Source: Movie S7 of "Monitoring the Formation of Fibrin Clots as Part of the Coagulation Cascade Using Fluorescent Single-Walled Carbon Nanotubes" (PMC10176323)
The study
The authors coat single-walled carbon nanotubes with DPPE–PEG, which binds fibrinogen, and test whether their near-infrared fluorescence can be used to follow what happens when thrombin acts on the fibrinogen. There are no cells in this sample.

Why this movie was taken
It is one of a series varying fibrinogen or thrombin concentration, in buffer or serum. Here a droplet of nanotubes with 0.2 mg/mL fibrinogen in PBS sits on a microscope slide, without imposed flow; thrombin (final 1.3 µg/mL) is added a few seconds into filming, at a time not given exactly. Single grey panel: near-infrared emission of the nanotubes (730 nm excitation, 100x objective); fibrinogen and thrombin carry no label of their own. Frames every 0.2 s, clock 0 to 599 s. Scale bar 10 µm.

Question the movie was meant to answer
How do individual nanotubes move over time in this mixture, and does their movement change during the recording?

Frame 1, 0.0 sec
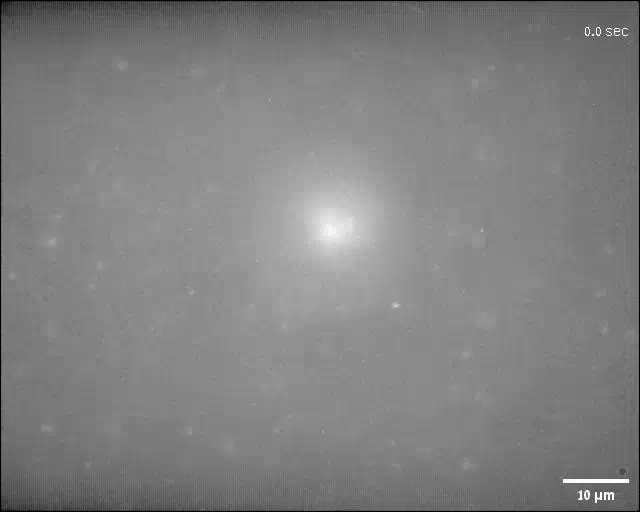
The system is the last step of blood clotting, rebuilt without cells. Fibrinogen is a soluble rod-like protein, here at roughly a tenth of its usual plasma concentration. Thrombin cuts short fibrinopeptides from its centre, exposing knobs that fit into pockets at the ends of neighbouring molecules. In other work, the resulting fibrin monomers assemble into half-staggered protofibrils, which bundle into fibres and branch into a gel. Neither protein is labelled, so the DPPE–PEG nanotubes, which bind fibrinogen, act as the reporters. In fluid they should wander by Brownian motion; if fibrin forms around them or links to their bound fibrinogen, they should become confined. Slowing would therefore report the change, though sticking to the glass could mimic it.

Thrombin is added only seconds into filming, so the fibrinogen should still be uncut and the mixture liquid. The nanotubes fit this: they are scattered as separate spots, a few sharp and many blurred because they lie at other depths, with no fibre-like arrangement. One much brighter body with a broad halo is probably a nanotube aggregate out of focus; since it precedes thrombin, it is not evidence of clotting. A single frame cannot show mobility, so free diffusion remains an expectation to test against the next frames.

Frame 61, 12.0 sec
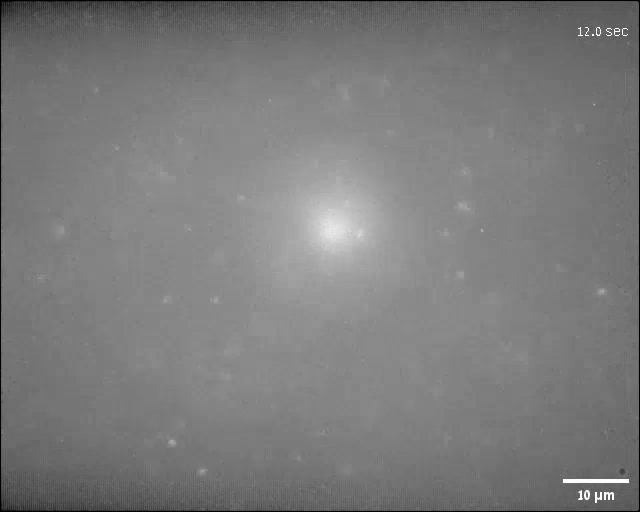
The nanotubes are still moving freely, so the fluid around them has not gelled. In-focus nanotubes are replaced by others at new positions every couple of seconds, and none can be followed from the start to 12 s. This fits Brownian motion through a focal plane only about a micrometre deep: nanotubes wander several micrometres sideways and also drift out of focus.

Nothing abrupt marks the arrival of thrombin in these 12 s: the diffuse background from out-of-focus nanotubes only sinks by about 4%, smoothly, so cleavage of fibrinopeptides cannot be assumed to have begun. Free motion would not settle this in any case, because cleavage and early, short protofibrils need not restrain a nanotube; that requires longer fibres or a network.

I would revise the central glow: it stays put while the nanotubes turn over, so it may be fixed illumination or background rather than an aggregate. A few pinpoint signals that never shift are probably camera pixels, not trapped nanotubes.

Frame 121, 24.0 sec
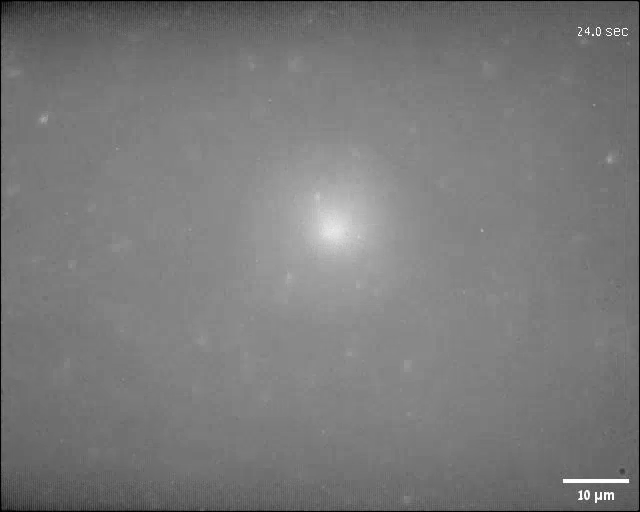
The mixture still behaves as a liquid: most nanotubes in focus are replaced by others within 2 s, and none is held in place. One bright nanotube or small bundle near the edge of the field can probably be followed from 16 to 20 s. It shifts only about 1 to 2 µm per 2 s, is not seen in focus at 22 s, and what is likely the same one reappears at 24 s about 4 µm from its 20 s position. A step that small is within what free diffusion of a long nanotube or bundle would give. Because it keeps travelling rather than jiggling about one point, it is not evidence of a fibrin trap. Its steps run mostly one way, so slight residual flow may contribute.

If thrombin is present, fibrin monomers and short protofibrils may be accumulating during this lag before gelation, but nothing here shows them directly. Any network at this stage is too sparse or too loosely linked to restrain the reporters visibly.

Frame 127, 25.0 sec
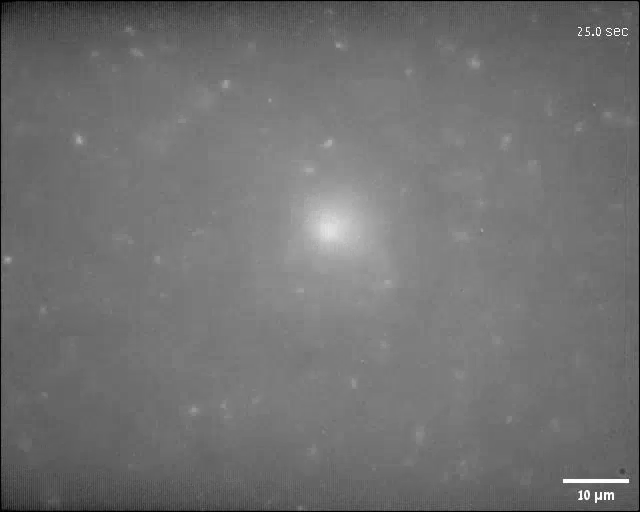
The whole mixture is disturbed at once, and this is probably the thrombin addition itself. Within 1 s many more nanotubes come into sharp focus across the field, while the diffuse background from out-of-focus nanotubes dims by about 7%. Brownian motion is random for each nanotube, so it would not bring so many into focus together. Fibrin assembly is also an unlikely cause, because protofibrils need time to grow and nothing fibre-like has appeared. An added drop could do it by stirring the fluid, diluting the nanotubes or changing the droplet's height. A refocus could look similar, but other recordings of the same series show the same sudden dimming at about 22 to 25 s, which fits a step in the protocol better than a chance refocus.

If so, the free motion so far was a baseline with uncut fibrinogen, and cleavage would only now be starting. Nanotubes cannot be matched confidently across this step, so it says nothing yet about confinement, and more sharp nanotubes does not mean brighter emission from each.

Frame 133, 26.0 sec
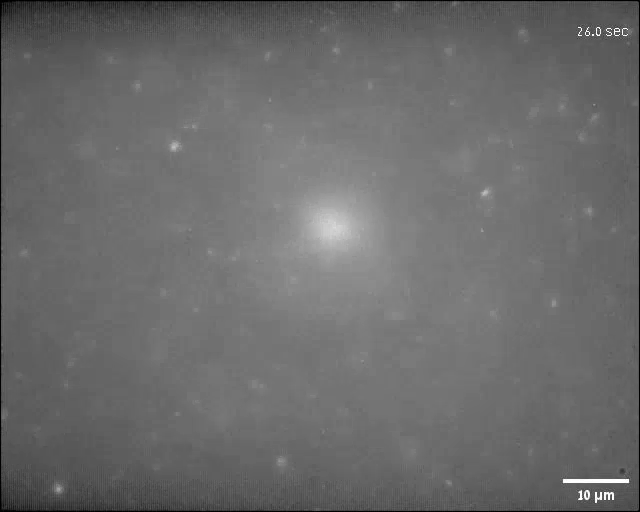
The nanotubes are still fully mobile just after the disturbance, so no fibrin is holding them. Almost every sharp nanotube seen at 25 s is gone from its place 1 s later, and others are in focus several micrometres away; only the pinpoint signals, probably camera pixels, have stayed put. A freely diffusing nanotube could move a few micrometres or leave focus in 1 s, so Brownian motion may be enough. Residual stirring could add to it, but because nanotubes cannot be matched across the interval, no common direction of flow can be read.

The diffuse background dims slightly further while sharp nanotubes remain numerous. The shift at 25 s was therefore not a momentary flicker, though dilution, a changed droplet height and refocusing all remain possible.

If thrombin has just arrived, it is probably still mixing and beginning to cut fibrinogen. Assembly of a restraining network would come later, and nothing fibre-like has appeared.

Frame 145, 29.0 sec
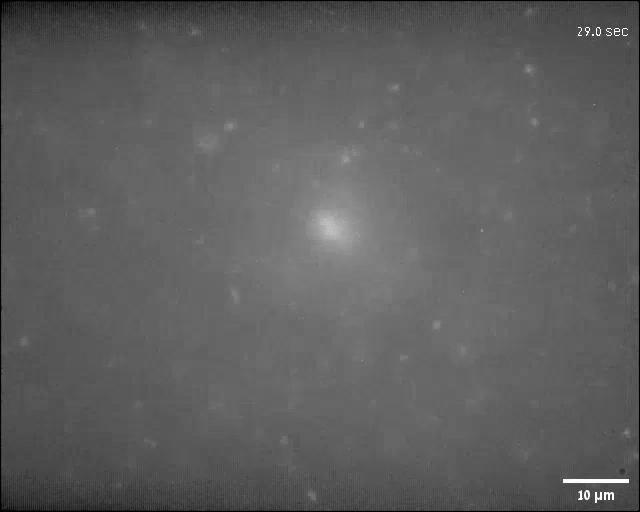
The nanotubes still diffuse freely about 4 s after the disturbance, so no network is holding them. In-focus nanotubes turn over almost completely each second. One possible match, from 27 to 28 s, shifts just under 2 µm and is gone from that spot by 29 s, so even this slower step is not trapping.

The slower change is in the out-of-focus population: the diffuse background keeps dimming across the field and the halo around the fixed central glow shrinks, with somewhat fewer sharp nanotubes by 29 s. A single quick refocus would not by itself give this continuing decline. Ongoing mixing and dilution, or a droplet still changing height, would fit better, though continued focus adjustment remains possible. A real drop in emission per nanotube as their surface proteins change is another possibility, but spots that drift in depth cannot be compared for brightness.

If thrombin has arrived, cleavage and early protofibril assembly may be under way, but nothing here shows either.

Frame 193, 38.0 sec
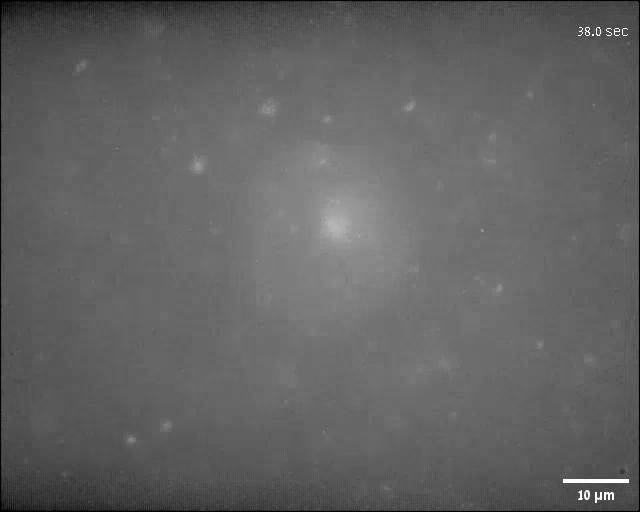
The mixture remains a liquid, but a few nanotubes now stay in focus long enough to compare their motion. One bright nanotube or bundle near the edge of the field probably persists from 30 to 37 s, working its way about 6 µm inward, so it is not trapped. Another, above the central glow, appears at nearly the same place at 35, 37 and 38 s, within about 1 µm, then blurs as it probably changes depth. This could be a larger, slower bundle, or different nanotubes passing the same spot. Most others still turn over, so a field-wide network is unsupported.

The main change is in the out-of-focus population. The diffuse background reaches its lowest level at about 30 s, roughly a quarter below that just before the disturbance, and then climbs back by about 8% by 38 s while the halo around the glow spreads again. Loss of emission as proteins on the nanotubes change would not be expected to reverse like this; an added drop still mixing with the nanotube suspension, or a droplet whose height or focus is settling, fits better. A sharp spot in the glow at 30 s is gone by 32 s while the glow persists, consistent with a nanotube crossing brighter, fixed illumination. Any thrombin cleavage and protofibril growth remain unseen.

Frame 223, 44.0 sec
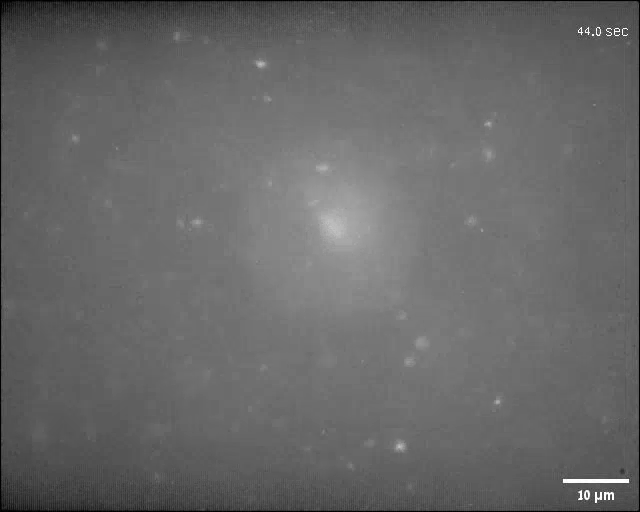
The nanotubes remain unconfined, but several can now be matched from one second to the next. The bright one to the left of the central glow shifts about 1 to 1.5 µm from 38 to 39 s. Another, high in the field, comes into sharper focus from 43 to 44 s while moving 1 to 2 µm. Probable steps of about 1 to 3 µm in a second fit Brownian motion of single nanotubes in a watery fluid. A close pair shifts about 1 µm in roughly the same direction from 42 to 43 s, which could be residual flow, a shared tether or chance.

Compared with the near-complete turnover at 26 s, this may mean that stirring is fading; slight thickening by early fibrin polymers is possible but not needed. The nanotube that lingered above the glow probably moves about 2 µm by 39 s and is then lost, which weakens my suggestion of early hindrance. None can be followed through all 6 s, so if thrombin is making protofibrils, they do not yet form a restraining network.

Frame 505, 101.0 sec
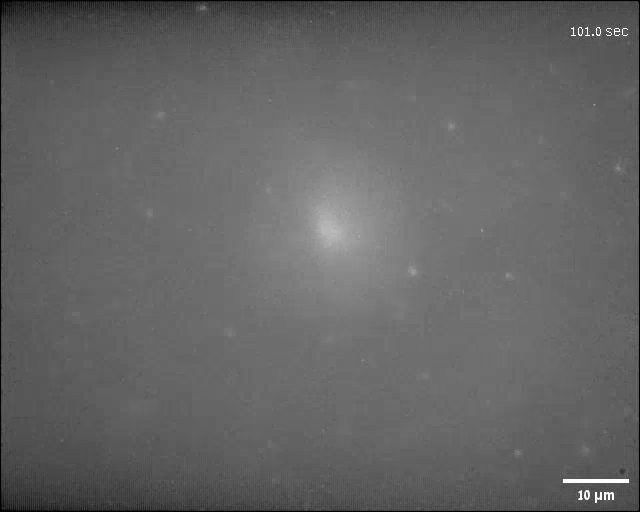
The fluid still lets nanotubes wander, but they wander less and fewer of them reach the focal plane. The typical random step in one second falls from at least 1.9 µm along each direction near 44 s to about 1.6 µm by 101 s, and bright nanotubes followed alone show a similar fall. Fibrin oligomers loading or linking the nanotubes through their bound fibrinogen would cause this; so would aggregation without fibrin, a focal plane closer to the glass, or losing the shortest, fastest nanotubes from view. The number in focus falls by more than half. SWCNTs bleach little, so gathering into fewer bodies, loss to surfaces or dilution are likelier than bleaching, although no clusters or fibres are visible yet.

The steps also stop being purely random. Nanotubes to the left of the glow drift slowly right, those to the right drift left, and those above and below also move inward, by about 0.4 to 0.5 µm per second. An inflow centred on the brightest illumination is probably light-driven circulation in the droplet rather than clotting.

The diffuse background recovers until about a minute and then slowly fades again. No nanotube is held in place, so any protofibrils made since about 25 s do not yet form a restraining network.

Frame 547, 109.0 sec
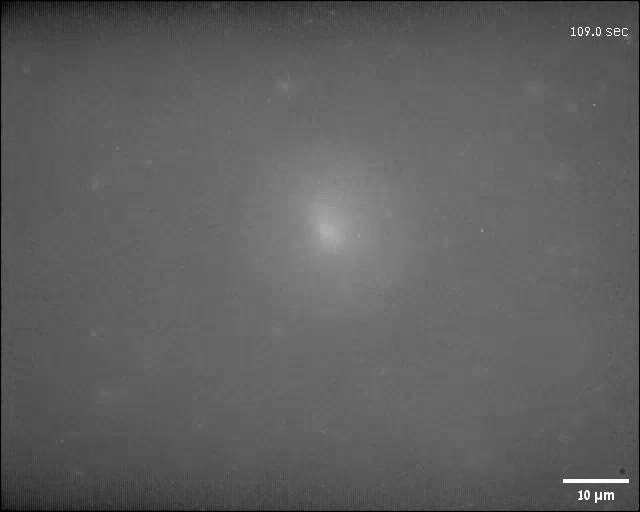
The reporters are still free to diffuse, although more slowly than in the first minute. The nanotube below and right of the central glow at 101 s has left that spot about a second later. Others come into focus elsewhere near the glow at 102 and 104 s, several micrometres away, and cannot be matched to it confidently.

Three probable matches show slower steps: one above and right of the glow moves only about 0.5 µm from 104 to 105 s, and two near the right side move roughly 1 to 1.5 µm from 105 to 106 s. None stays: the first is out of focus at 106 s, and the other two have left their spots by 108 s. Single short steps are expected in Brownian motion, so these three alone do not show restraint.

Only a few blurred nanotubes remain near focus at 109 s, fewer than in the seconds before, as numbers fluctuate around a level that is already well below that at 44 s. Thrombin may be producing protofibrils, but no restraining network is evident.

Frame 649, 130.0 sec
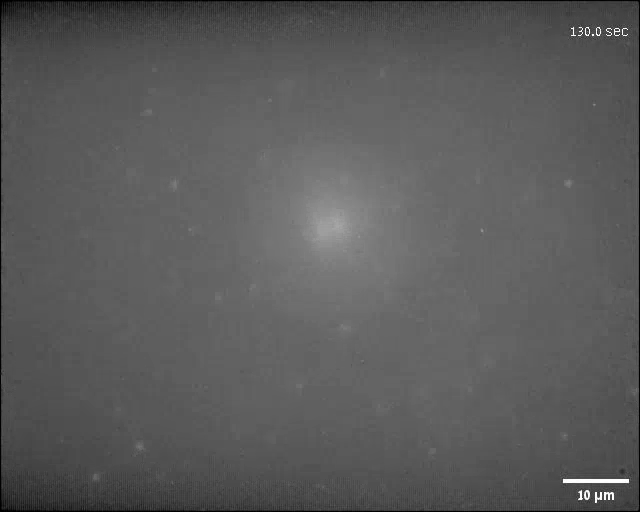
The nanotubes are still diffusing through liquid about 100 s after the disturbance, with no sign of a network holding them. The set of nanotubes in focus is almost wholly replaced every 3 to 4 s. One possible match, toward the right edge of the field, moves about 4 µm from 123 to 126 s and about 2 µm by 130 s. Such steps fit Brownian motion, though the gaps leave its identity uncertain.

The sparse moment at 109 s was a dip, since more nanotubes are in focus at 113 s and again at 130 s. The thinning itself is real: numbers have levelled off at less than half of those near 44 s. No lasting clusters form: two neighbours seen at 126 s below and right of the central glow have gone by 130 s.

The core of the glow slowly changes from elongated to broader, so it may not be purely fixed illumination; deep, out-of-focus nanotubes or a changing droplet could reshape it. Thrombin may be making protofibrils, but they remain too short or sparse to hold these reporters.

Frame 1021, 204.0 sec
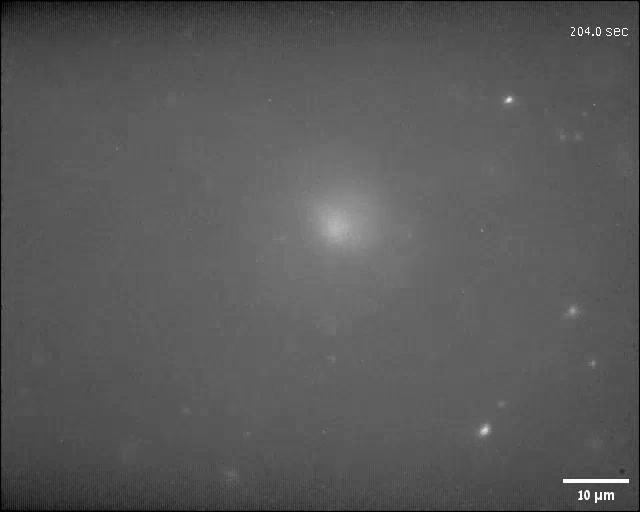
The nanotubes are still not held in place about 3 min after the probable thrombin addition, but they are moving less than they did at first. The random part of a one-second step is now about 1.4 µm along each direction, compared with at least 1.9 µm in the first minute, and a few reporters can be followed for 14 to 16 s. One enters from the right at 152 s and travels about 13 µm toward the glow by 166 s. Nanotubes on the right side drift inward at nearly 0.8 µm per second on average, so the slow inflow continues.

A few reporters now look brighter and more compact: one near the lower right at 167 s, gone by 179 s, and two toward the right side at 204 s. These may be long nanotubes or small bundles. Linking by thrombin-made fibrin oligomers would make reporters larger and slower together, as seen, but bundling without fibrin, or the loss of short nanotubes from view, would do the same. Numbers in focus continue a slow decline through their fluctuations, and no fibre-like arrangement appears.

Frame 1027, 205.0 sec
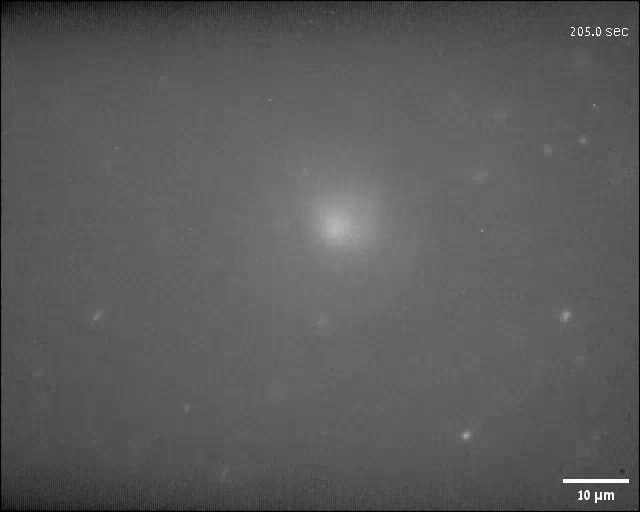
The nanotubes still move by micrometres, so nothing holds them, but these steps come from a population that has already slowed. The bright nanotube or bundle near the lower right probably moves about 3 µm in this second, and another at the right side about 1.3 µm. Two reporters are too few to judge; over the preceding 40 s the random step averaged about 1.4 µm per second along each direction, against at least 1.9 µm near 44 s. The lower one also dims as it moves, and the bright one at the upper right is lost from focus, so depth affects their brightness.

Several probable matches shift leftward and at least one goes the other way. On this side of the glow a leftward bias fits the slow inflow toward the centre, with random motion still large enough to reverse single steps. A faint spot at the lower left stays within about 0.5 µm, too brief to show trapping. Thrombin-made fibrin oligomers may be part of the slowing, but any polymer still leaves these nanotubes room to move.

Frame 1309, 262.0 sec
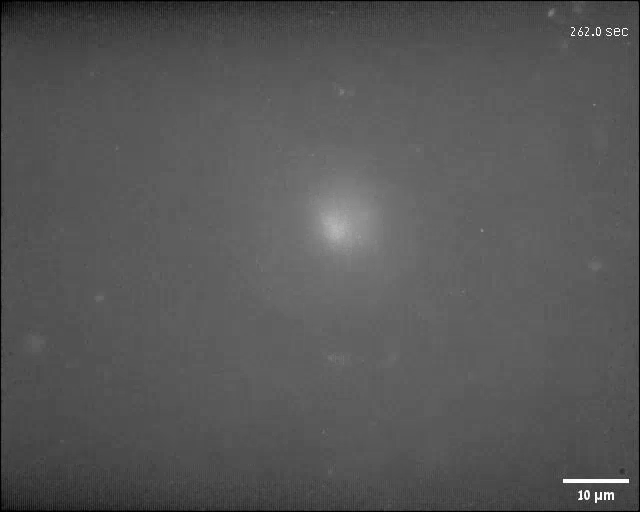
The nanotubes still change places throughout the field, so no lasting, field-wide network has formed almost 4 min after the probable thrombin addition. They do so at a clearly slower pace: the random part of a one-second step is now about 1.2 µm along each direction, and a nanotube in focus is roughly twice as likely as in the first minute to be found again within 2 µm a second later.

The clearest example is a compact nanotube or bundle below and right of the central glow, which stays in view from 229 to 245 s and ends only about 5 µm from where it began. A reporter moving at the early pace would typically have gone about 10 µm. It backtracks and wanders rather than jiggling about one point, so it is slowed, not trapped. Being a larger bundle would explain this, and so would a fluid thickened by fibrin oligomers or a load of fibrin on the nanotube; the frames cannot tell these apart.

Numbers in focus have fallen further, to about a quarter of those near 44 s. A close pair high on the right at 252 to 257 s and several spots entering together at the top edge by 262 s may be the first signs that some nanotubes are joined.

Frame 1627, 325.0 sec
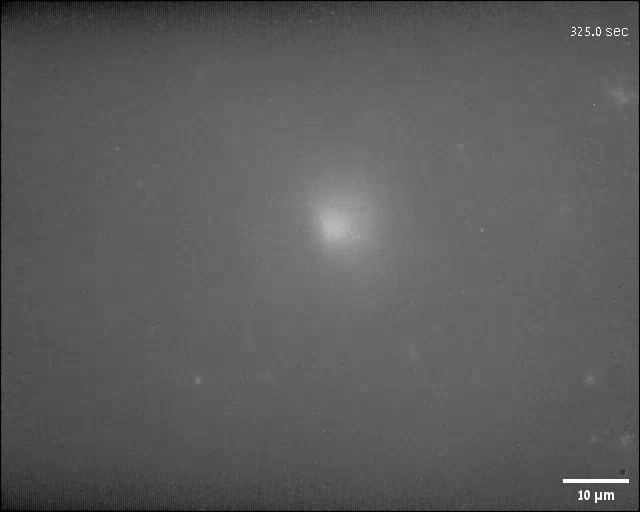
Some nanotubes are now joined into a large, flexible cluster that drifts through the fluid, but no network holds it in place. It comes in at the top edge on the right at about 265 s as a knot of several spots with a tail of three or four more, some 6 to 8 µm long in all. The spots stay together until the group blurs at 286 to 289 s, for more than 20 s, while the tail swings round and folds back against the knot. Free nanotubes would have scattered within a few seconds. Short fibrin polymers bridging nanotubes through their bound fibrinogen would give such a soft link; aggregation without fibrin could look similar.

The cluster drifts toward the glow at about 0.7 µm per second. A bright reporter further down keeps nearly the same pace, about 13 µm from 271 to 289 s, jittering little around its path. Nanotubes on the far left move the opposite way, also inward, so the liquid converges on the illuminated centre rather than sliding to one side. Drift like this argues against a gel anchored to the glass, but not against fibrin pieces carried in liquid.

By 325 s neither is recognizable, and few single nanotubes are in focus. Five minutes after the probable thrombin addition, clustering and slower random motion are shown; confinement is not.

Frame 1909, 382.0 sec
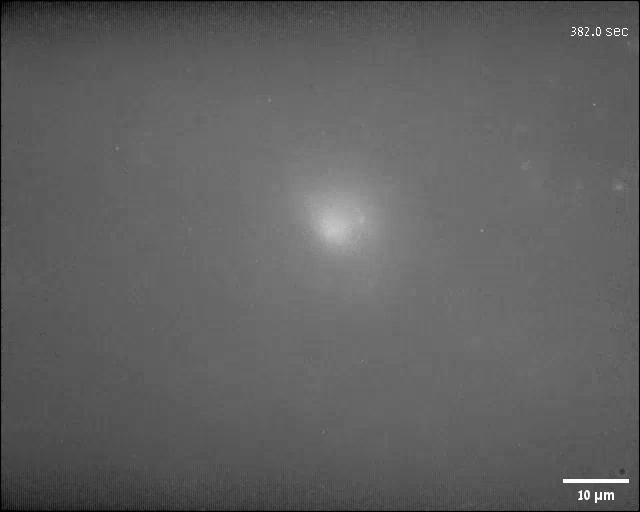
The fluid keeps carrying nanotubes toward the glow rather than letting a network hold them. The diffuse patch at the right edge at 325 s is probably a small group of reporters that can be followed inward. It moves toward the glow in every interval, about 5 to 11 µm each time, and probably ends as the faint spot at the glow's edge at 382 s, about 40 µm away. Brownian motion would not keep one direction for so long. Reporters above the glow move downward as those on the right move left, so the inflow seen earlier persists, at about 0.7 to 1.1 µm per second. Evaporation or heating by the light could drive it. Around this drift the reporters jitter only about 1.1 µm per second along each direction, well below the first minute.

This group shows no sign of rigid fibrin linkage: two members about 2.5 µm apart at 353 s are probably 5 µm apart by 363 s, and only one remains recognizable at 372 s. A loose or breaking link is still possible. Flow this steady argues against a gel fixed to the glass here, six minutes in, but small fibrin polymers could be travelling unseen.

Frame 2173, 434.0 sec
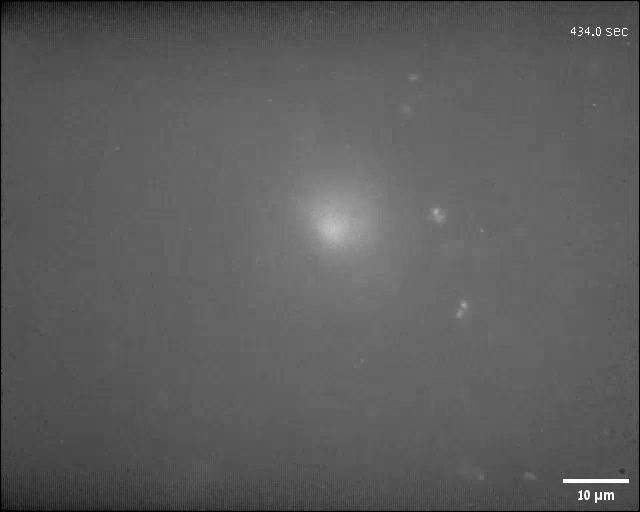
Nanotubes are probably now linked into small clusters, which the fluid still carries. A close pair enters from the right edge at 408 s and drifts toward the glow by about 7 to 10 µm at each step. Its two parts are about 1.5 µm apart at both 417 and 434 s, but the line joining them has turned. Free nanotubes would normally separate over that time, so this is better evidence for a link than the loose group at 325 to 382 s. A second, multi-part cluster moves about 7 µm the same way from 426 to 434 s, and a third probably keeps that course from 399 to 426 s.

These clusters stay recognisable longer than earlier reporters, as expected if they are larger and diffuse less. Thrombin-made fibrin oligomers could bridge nanotubes through their bound fibrinogen, although preformed bundles or nanotube aggregation without fibrin would look similar. Steady drift and tumbling show that no anchored gel holds them.

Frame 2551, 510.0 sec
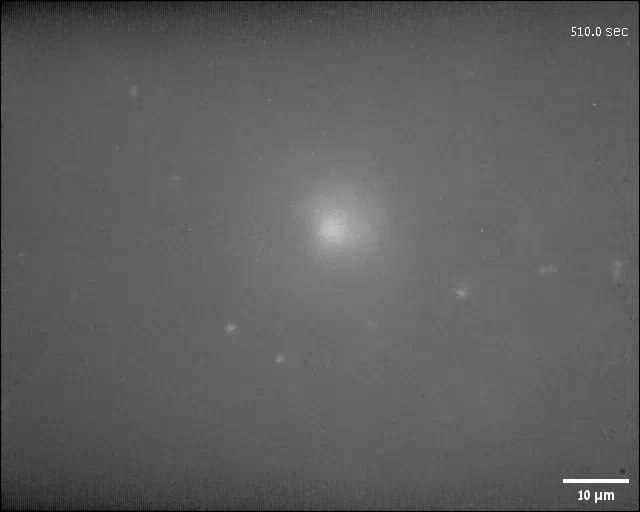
Slow flow is still carrying nanotube clusters through liquid about eight minutes after the probable thrombin addition, so no gel fixed to the glass is holding them here. The close pair moves leftward about 9 µm from 434 to 447 s and 7 µm by 460 s, and can be followed almost without a break below the glow and beyond it; the sharp spot there at 510 s is very probably the same pair. It stays compact or elongated rather than separating, which supports a real link.

The pair slows on the way, from about 0.7 to 0.4 µm per second, and from about 502 s it hardly advances. This need not be fibrin: drift is inward from both sides of the field, so it must fade to nothing somewhere near the centre, and the pair has reached that slack region. Other clusters, right of the glow, still travel about 8 µm in 10 s.

What has fallen everywhere is the random part of the motion, now below 1 µm per second along each direction, about half or less of its early value. Several compact or multi-part clusters are in focus at 510 s, and their size alone may explain this. Fibrin oligomers may be bridging these nanotubes, but fibrin-independent aggregation is equally possible.

